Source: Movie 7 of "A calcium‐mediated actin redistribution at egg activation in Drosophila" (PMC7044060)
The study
The authors dissect mature Drosophila oocytes, activate them outside the body without sperm, and use live imaging, drugs, genetics and mechanical pressure to study how the actin cytoskeleton and intracellular calcium relate during egg activation.

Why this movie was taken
It is part of the basic description of actin during activation, with no inhibitor or mutation. One mature egg chamber expresses F-Tractin.tdTomato in the germline; this marker labels filamentous actin (F-actin) and is shown in grey, brighter where there is more signal. The oocyte lies in halocarbon oil and activation buffer is added to trigger activation. Single panel, inverted Leica SP5 confocal, each frame a projection of about 40 µm depth. The movie covers 20 min in 40 frames, so about 30 s apart; no clock or scale bar is visible in the frames seen. Bright signal outside the egg chamber is ovarian tissue left from dissection.

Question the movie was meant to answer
Does the F-actin signal in the oocyte change after activation buffer is added, and if so when and where?

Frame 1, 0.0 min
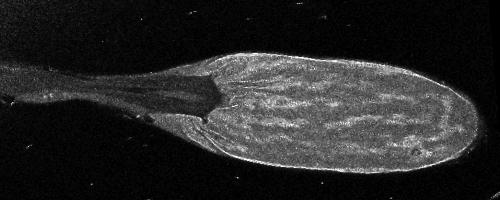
This is a mature Drosophila oocyte, a single large cell enclosed by its eggshell and arrested in meiosis I. Its rounded posterior end lies opposite the tapered anterior, where the dorsal appendages of the eggshell extend. The appendage region is comparatively dark, as expected for structures made by follicle cells when the marker is expressed in the germline; its weaker signal is probably autofluorescence or scatter.

In the fly, activation happens as the egg passes through the oviduct, without needing sperm. From other work, the egg takes up fluid and swells, and mechanosensitive Trpm channels admit calcium, which sweeps across the cell as a wave. Meiosis then resumes and maternal mRNAs are translated or degraded. Hypotonic activation buffer reproduces this in a dish. The experiment asks whether the F-actin beneath the membrane, which could set how the cortex responds to swelling, reorganizes too.

The oocyte now looks unactivated. F-Tractin marks a thin, continuous cortical rim along both flanks and around the posterior, plus patchy lengthwise streaks with no front or focus of enrichment. Because the projection is about 40 µm deep, those streaks are probably cortical actin on folds of a slack surface seen face-on, rather than cables deep in the cytoplasm. One frame cannot show whether buffer has already reached the cell.

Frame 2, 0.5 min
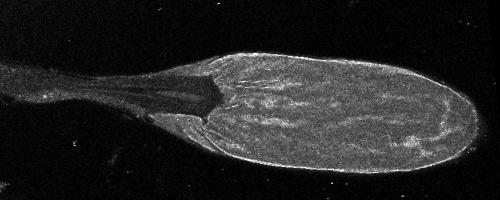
The oocyte's cortex keeps its folded arrangement, so this frame gives only a weak hint that buffer has arrived. The lengthwise F-Tractin streaks stay in the same places, but stand out about a fifth less from the signal between them, mostly toward the posterior and along one half of the cell. The cortical rim stays thin and continuous, so this is not a general loss of F-actin. Near the appendage base a few fine lines look sharper, and the curved streak with its brighter patch remains near the posterior.

If the streaks are folds of a slack cortex, slight swelling would flatten them and spread their actin signal without any filaments disassembling. A small focus shift as liquid was added would also weaken some streaks while sharpening others, and fits the uneven change better. Local actin disassembly is possible, but a single 30 s step cannot show it. The egg's outline has not changed, and no front of F-actin enrichment is visible at either pole.

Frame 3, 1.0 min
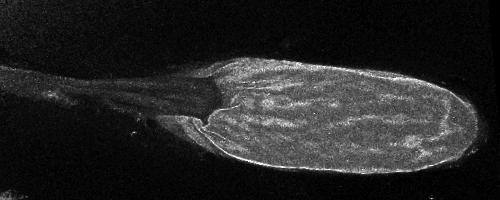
The oocyte has most likely been nudged or rolled slightly, probably as buffer flowed in, rather than remodelling its actin. The appendages have shifted, loose debris around the egg has moved, and one flank sits slightly inward while the opposite flank and posterior tip hold their place.

The lengthwise F-Tractin streaks of the mid-body are still there, in the same arrangement and somewhat clearer than 30 s ago. Their brief weakening was therefore probably a change in focus, with the folds of the cortex still in place and no sign of filament loss.

Beside the appendage base, a sharp curved F-actin line now stands out, probably cortex folded around the indented anterior end and seen more edge-on. Toward the posterior, the shifted flank has a bright inner line with a fainter layer outside it, perhaps cortex at two depths in the tilted cell. Neither pole shows a spreading F-actin increase.

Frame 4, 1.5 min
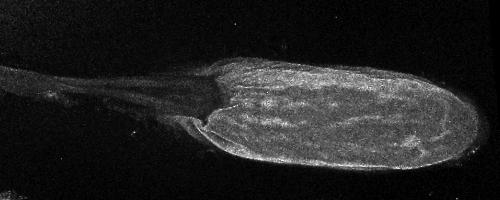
The oocyte's cortex is probably being viewed at a different depth or tilt, because both flanks change together while the middle of the cell does not. Along the flank that shifted earlier, the sharp F-Tractin rim has given way to a broad, grainy band that fills the darker gap beside the fine lines near the appendage base. The opposite rim has also thickened over much of its length. Cortical actin seen more face-on would look like this. New filament assembly along the flanks is possible, but the simultaneous change in the appendages' appearance makes it less likely.

The mid-body streaks and the posterior patch have kept their places, which argues against much further rolling; my earlier roll may have been partly a depth change. The cell looks slightly narrower, so swelling is still not evident. F-actin shows no front advancing from either pole, and activation cannot yet be read from this marker.

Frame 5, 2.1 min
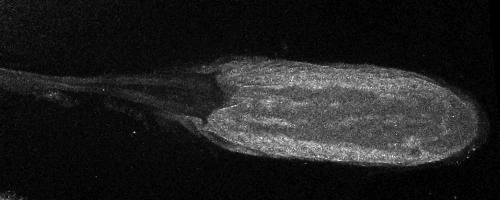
The oocyte's flank cortex now shows face-on along both sides, most likely because the imaged slab sits at a different level of the rounded cell, not because actin has assembled. The flank that still had a sharp F-Tractin rim 30 s ago now carries a broad, grainy band almost matching the one opposite, with only a thin edge line left. The outline has drawn in slightly on that side, as expected if the slab moved toward a narrower level of the cell. The sequence of one flank, then the other, would also fit a slight tilt.

A real thickening of cortical F-actin cannot be excluded, but the bands extend along the flanks at once, with no front starting at a pole.

The mid-body streaks keep their positions but look fainter, and the posterior patch and curved streak have softened. Folds beginning to flatten could contribute, yet the cell is no wider, so swelling remains unproven.

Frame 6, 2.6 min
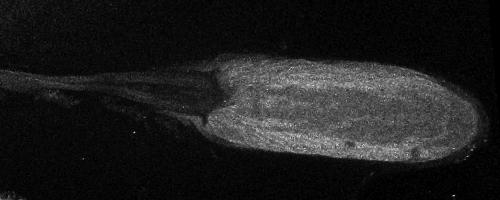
The oocyte's cortex is becoming smoother, and I now lean toward folds flattening as buffer enters, though this is not proven. The lengthwise F-Tractin streaks of the mid-body, fading since 1.0 min, have nearly dissolved into an even, grainy signal, and the sharp lines near the appendage base have softened. The flank bands persist, so cortical F-actin is not being lost wholesale.

The cell still narrows: one flank has drawn inward again while the other barely moves. I explained this as imaging a narrower level of the cell, but that alone should bring more of the surface facing the objective into the slab and not erase its streaks. Tilt, or blurring as buffer mixes with oil, remains possible because the appendages lose detail too.

Two small dark spots lie along the drawn-in flank, probably droplets or debris blocking light. No F-actin front leaves either pole.

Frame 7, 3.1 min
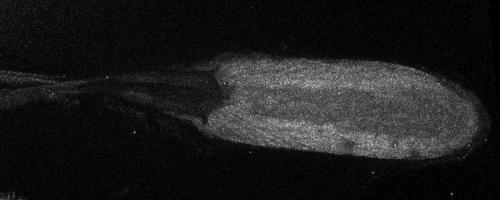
The oocyte has probably lost most of its cortical folds by now, and now shows a broad F-Tractin band along both flanks with a thinner one around the posterior, enclosing a dimmer, nearly streak-free middle. In other eggs from this study, ridges in the cortex disappear as the egg swells in activation buffer, which supports flattening here. A change in the imaged level must also contribute, because the appendages have dimmed and shifted along with the cell. If the slab no longer includes the near surface, the sloping flanks would appear as bands around cytoplasm with little F-actin.

The same flank draws in slightly again while the other holds, and the outline is now about 15 to 20% narrower along the anterior half and mid-body than at the start. Two other eggs in this study narrow by a similar amount early on, so a chance tilt of this one is a weak explanation. A slack, flattened cell that becomes rounder in section as it fills would narrow in this view, although a shift of the egg whenever buffer is added could do the same. Outline width therefore cannot say whether volume has risen.

A dark spot beside the moving flank stays put, so it is probably not carried by the cortex. No polar F-actin front is visible.

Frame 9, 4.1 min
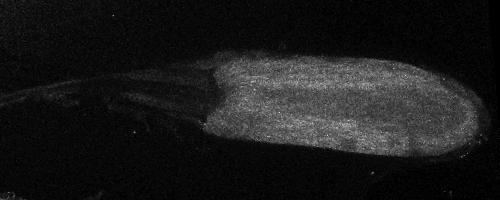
The oocyte is still settling or tilting in its new medium, but its posterior cortex is beginning to behave differently from the rest. The F-Tractin band at the tip brightens by roughly 10%, and more along its inner side, while the bands along the flanks dim slightly. It does not yet spread forward. In other work the calcium wave starts from one or both poles, so the posterior is a natural place for an activation response to appear, but this small change does not establish an F-actin wave.

The distal appendages have swung into a single curved strand, mostly within the first 30 s, which suggests that fluid is still moving around the egg. The flank near the dark spots draws in slightly again while the opposite flank holds; a cell rounding up as it fills and a slight tilt would both look like this.

The dim middle now tapers toward the anterior, where a grainy signal joins the two flank bands. Probably the narrower anterior end is tilted so that more of its cortex lies within the imaged slab. Local F-actin assembly is possible, but the signal there only matches the bands and has no sharp leading edge.

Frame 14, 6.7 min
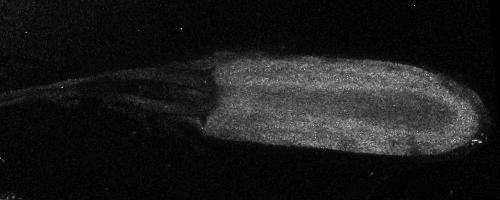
The oocyte is enriching F-actin at its posterior cortex, and the enrichment is beginning to move forward. The F-Tractin band around the posterior tip, narrow at 4.1 min, broadens inward step by step and brightens by about a third, levelling off in the last minute. The bands on the posterior flanks follow with a weaker rise, about 15% close to the pole and less farther forward, while the anterior half stays level or dims slightly. That is a diffuse front covering roughly the posterior third of the cell.

In other work the activation calcium wave starts from one or both poles, and calcium can drive actin remodelling, so local filament assembly or recruitment is plausible. In a sister egg of this study in the same buffer, imaged with a calcium reporter, a calcium wave crosses the cortex from the posterior before F-actin rises there. Calcium is not imaged here, however. Posterior tilt, bringing more sloping cortex into the slab, could add to the inward broadening, and the anterior margin's notch has also become shallower. But the tip's outer edge and the flanks barely move, which makes tilt a weaker explanation for the brightening.

The cell's width is nearly steady, so the earlier narrowing has largely stopped.

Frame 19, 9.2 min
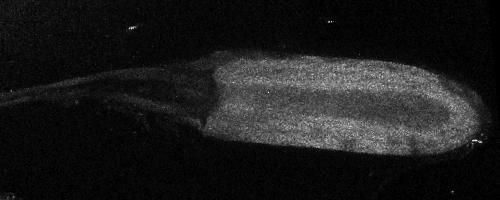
The oocyte's rise in cortical F-actin is moving forward, from the posterior into the mid-body. The F-Tractin flank bands brighten most at mid-body, by about a tenth, and by only about half that nearer the anterior. The posterior tip has stopped rising: its outer part is already dimming slightly, while the inner edge of its band creeps a little farther inward. The place of fastest increase has therefore left the pole, as expected for a travelling wave of enrichment with a broad, soft leading edge.

The cell's outline and the dark spots along its flank barely move, so rolling explains this less well than it did the early changes. The appendages brighten by only a few percent, and one region dims while another rises, which argues against a simple gain in signal. Filament assembly or recruitment to the cortex is the likelier reading, though F-Tractin reports bound filaments without distinguishing the two. The central interior stays dim, so the gain belongs to the cortex. The dim interior also reaches farther toward the anterior, perhaps mainly because the bands beside it are brighter.

Width and length are steady.

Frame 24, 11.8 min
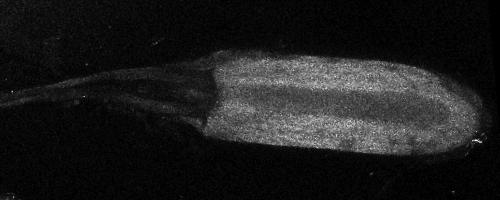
The oocyte's F-actin enrichment has moved on into the anterior half, and the posterior cortex behind it is already losing signal. The F-Tractin flank bands brighten most in the anterior half, by about 15%, less at mid-body, and hardly at all just behind it. The posterior tip and the flanks next to it dim by about 12% over the same interval. This is a steady fall through the whole interval. The outline, appendage base and dark spots barely move, so this is hard to blame on rolling.

The cortex thus seems to gain F-actin for a few minutes and then return it, each place in turn from posterior to anterior. That sequence would fit a broad wave of F-actin reorganization, perhaps following a calcium wave that cannot be seen here. The front is diffuse, spread over much of the cell's length at once.

The dim interior is better defined toward the anterior as the bands beside it brighten. A small tilt could lower the tip's signal, but would not by itself move the region of fastest rise along both flanks together. The egg's width remains steady.

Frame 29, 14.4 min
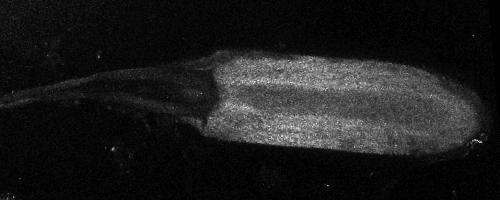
The oocyte now has a travelling fall in cortical F-actin following the travelling rise. The F-Tractin bands dim by about 15% along the posterior half, while the flanks of the anterior half go on brightening, by 7 to 10%, so the two ends of one cortex change in opposite directions at the same time. The line between loss and gain lies near mid-body on both flanks. It moves anteriorly during the interval, and the fall reaches the flanks just behind mid-body after those nearer the pole.

The outline, the spots and the anterior margin hold still, so rolling is unlikely, and bleaching cannot raise one end while lowering the other. The interior brightens by a few percent along much of its length, as if a little F-actin or unbound marker were leaving the cortex for the cytoplasm; overlap within the projection could mimic that.

Cortical disassembly or redistribution is plausible. In a sister egg of this study imaged with a calcium reporter, F-actin falls about a minute after calcium does, so the loss may mark recovery after the calcium rise. Calcium is not imaged here, however. Patchy optics from mixing buffer and oil could distort the boundary.

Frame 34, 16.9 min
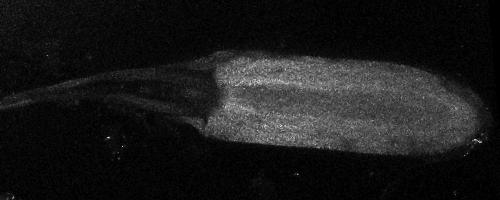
The oocyte's zone of lower cortical F-actin keeps expanding toward the anterior and now takes in the mid-body. The F-Tractin flank bands there dim by about a fifth, the steepest loss anywhere in this interval. The bands beside the appendage base hold nearly level, having stopped rising, and the posterior flanks nearest the tip are close to the end of their fall. The bright part shrinks back toward the appendage end on both flanks, with a diffuse boundary rather than a sharp front. The outline and dark spots stay put, so this is unlikely to be rolling.

The mid-body interior does not brighten as its flanks fall. That weakens my suggestion that F-actin disperses into the cytoplasm; net filament loss, or less marker bound at the cortex, fits better. Bleaching may contribute, but alone it should not spare one end.

The posterior tip has almost stopped dimming and keeps a modest band against the interior, perhaps because its F-actin has reached a new steady level. Near the anterior, fine lengthwise lines look crisper as the surrounding band thins, so slow tilt or depth drift remains possible. The egg's width has not changed.

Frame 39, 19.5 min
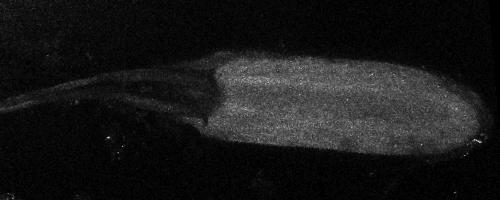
The oocyte's cortical F-actin decline has now reached the anterior end, the last part of the posterior-to-anterior sequence. The F-Tractin bands beside the appendage base, the last bright part of the flanks, dim by nearly a fifth, at a fairly steady pace that has not clearly stopped. Mid-body falls by about a tenth, and the posterior flanks and tip hardly change. The two flanks are left more even in contrast and closer to the dim interior. The fine lengthwise lines near the anterior margin weaken in place, while the posterior tip holds its signal, which supports a new lower level there.

The outline and flank spots stay put and the appendages dim by only a few percent, so rolling or a general loss of light is unlikely. Bleaching or slow depth drift may contribute.

Taken together, a rise and then a fall, each crossing the cell from posterior to anterior in about seven minutes, fit a slow, broad wave of cortical F-actin reorganization. The fall trails the rise by a similar time. Calcium probably sets it off, but this movie cannot show that. The outline, once narrowed, gives no measure of volume, so swelling is neither shown nor excluded.

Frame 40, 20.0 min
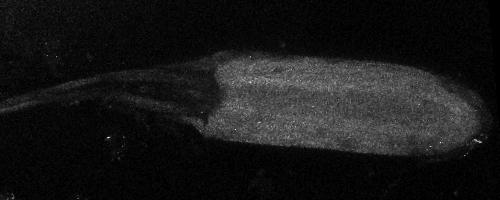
The oocyte's posterior cortex has settled at its lower F-actin level, but its anterior cortex is probably still finishing its decline. In this last half minute the F-Tractin bands near the posterior keep the same brightness, and the band around the tip still stands out modestly against the dimmer interior. The bands beside the appendage base slip by about 2%, which is small for one step but continues the fall of the preceding minutes. A short lengthwise line near the anterior margin softens while a longer one beside it persists. That is within the flicker of single frames, so I do not read it as filament loss. The outline is unchanged.

No second rise starts at either pole. At the posterior, several minutes without change suggest that filament assembly and loss have come into balance; at the anterior the movie ends too soon to tell.

For the question asked, cortical F-actin does appear to change: a rise and then a fall, each beginning at the posterior and travelling to the anterior. This is one egg without a calcium signal or an unactivated control, so the cause remains unresolved, and drift and bleaching may alter the size of the change.

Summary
The mature Drosophila oocyte has a cortex of F-actin beneath its membrane. In other work, activation buffer swells the oocyte, and calcium enters through Trpm channels and spreads as a wave from one or both poles (PMC7252351). At 0.0 min, F-Tractin marks a thin rim and lengthwise streaks, probably folds of a slack cortex. By about 3 min the streaks are nearly gone, broad bands fill both flanks, and by 4.1 min the outline is about a fifth narrower over most of its length. Folds flattening as the cell fills and a change in the imaged level probably both contribute. From about 4 min F-actin signal rises at the posterior tip, by about a third at 6.7 min, and the rise then travels forward through the mid-body to the appendage end, which peaks at about 14 to 16 min. A fall follows in the same direction, under way at the posterior by 9 min, at mid-body from about 13 min, and near the appendage base after about 16.5 min. At 20.0 min the cortex is lower and more even, and only the anterior is still dimming.

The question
The movie answers the question: F-actin signal changes in two phases. Early, from 0.0 to about 4 min, the cortical pattern goes from streaks and a sharp rim to broad grainy bands, but the image shifts at the same time, so cause and timing are uncertain. Later, with the outline steady, a broad wave of enrichment and then loss starts at the posterior pole and crosses the cell. The half-way points of both the rise and the fall take about seven minutes to pass from tip to appendage end. The 14.4 min frame shows this best: over the preceding interval the anterior flanks were still gaining signal while the posterior flanks were losing it, which bleaching or a gain change cannot produce. The front is diffuse. Calcium, the moment of buffer arrival and an unactivated control are not shown, so cause remains unresolved.

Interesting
1. The oocyte narrows as its streaks disappear, and two other eggs in this study narrow similarly early on. A flattened, slack cell could become rounder in section as it fills, so a narrower outline need not mean it failed to swell. My confidence is low to moderate, because a shift of the egg whenever buffer is added would look similar. Fast 3D imaging with a membrane marker could measure volume and folds together.

2. Cortical F-actin rises and then falls, both posterior first. In a sister egg imaged with a calcium reporter, F-actin rises about three minutes after calcium and falls about one minute after calcium does. F-actin may therefore build up while calcium is high and be lost as it recovers, rather than being taken apart by the calcium rise. My confidence is high for the travelling signal and low for this mechanism. Lowering calcium early, or holding it high, while imaging F-Tractin beside a membrane-bound control fluorophore would test it.

3. The posterior tip loses its enrichment first, yet keeps a modest band above the interior for the last five minutes. A lasting pool of F-actin could remain there, perhaps linked to the long F-actin projections that Oskar induces during oogenesis and that are thought to anchor germ plasm (PMC8064586). My confidence is low, since the curved tip puts more cortex in the projection. FRAP of labelled actin at the tip and flanks, with and without Oskar, would test this.

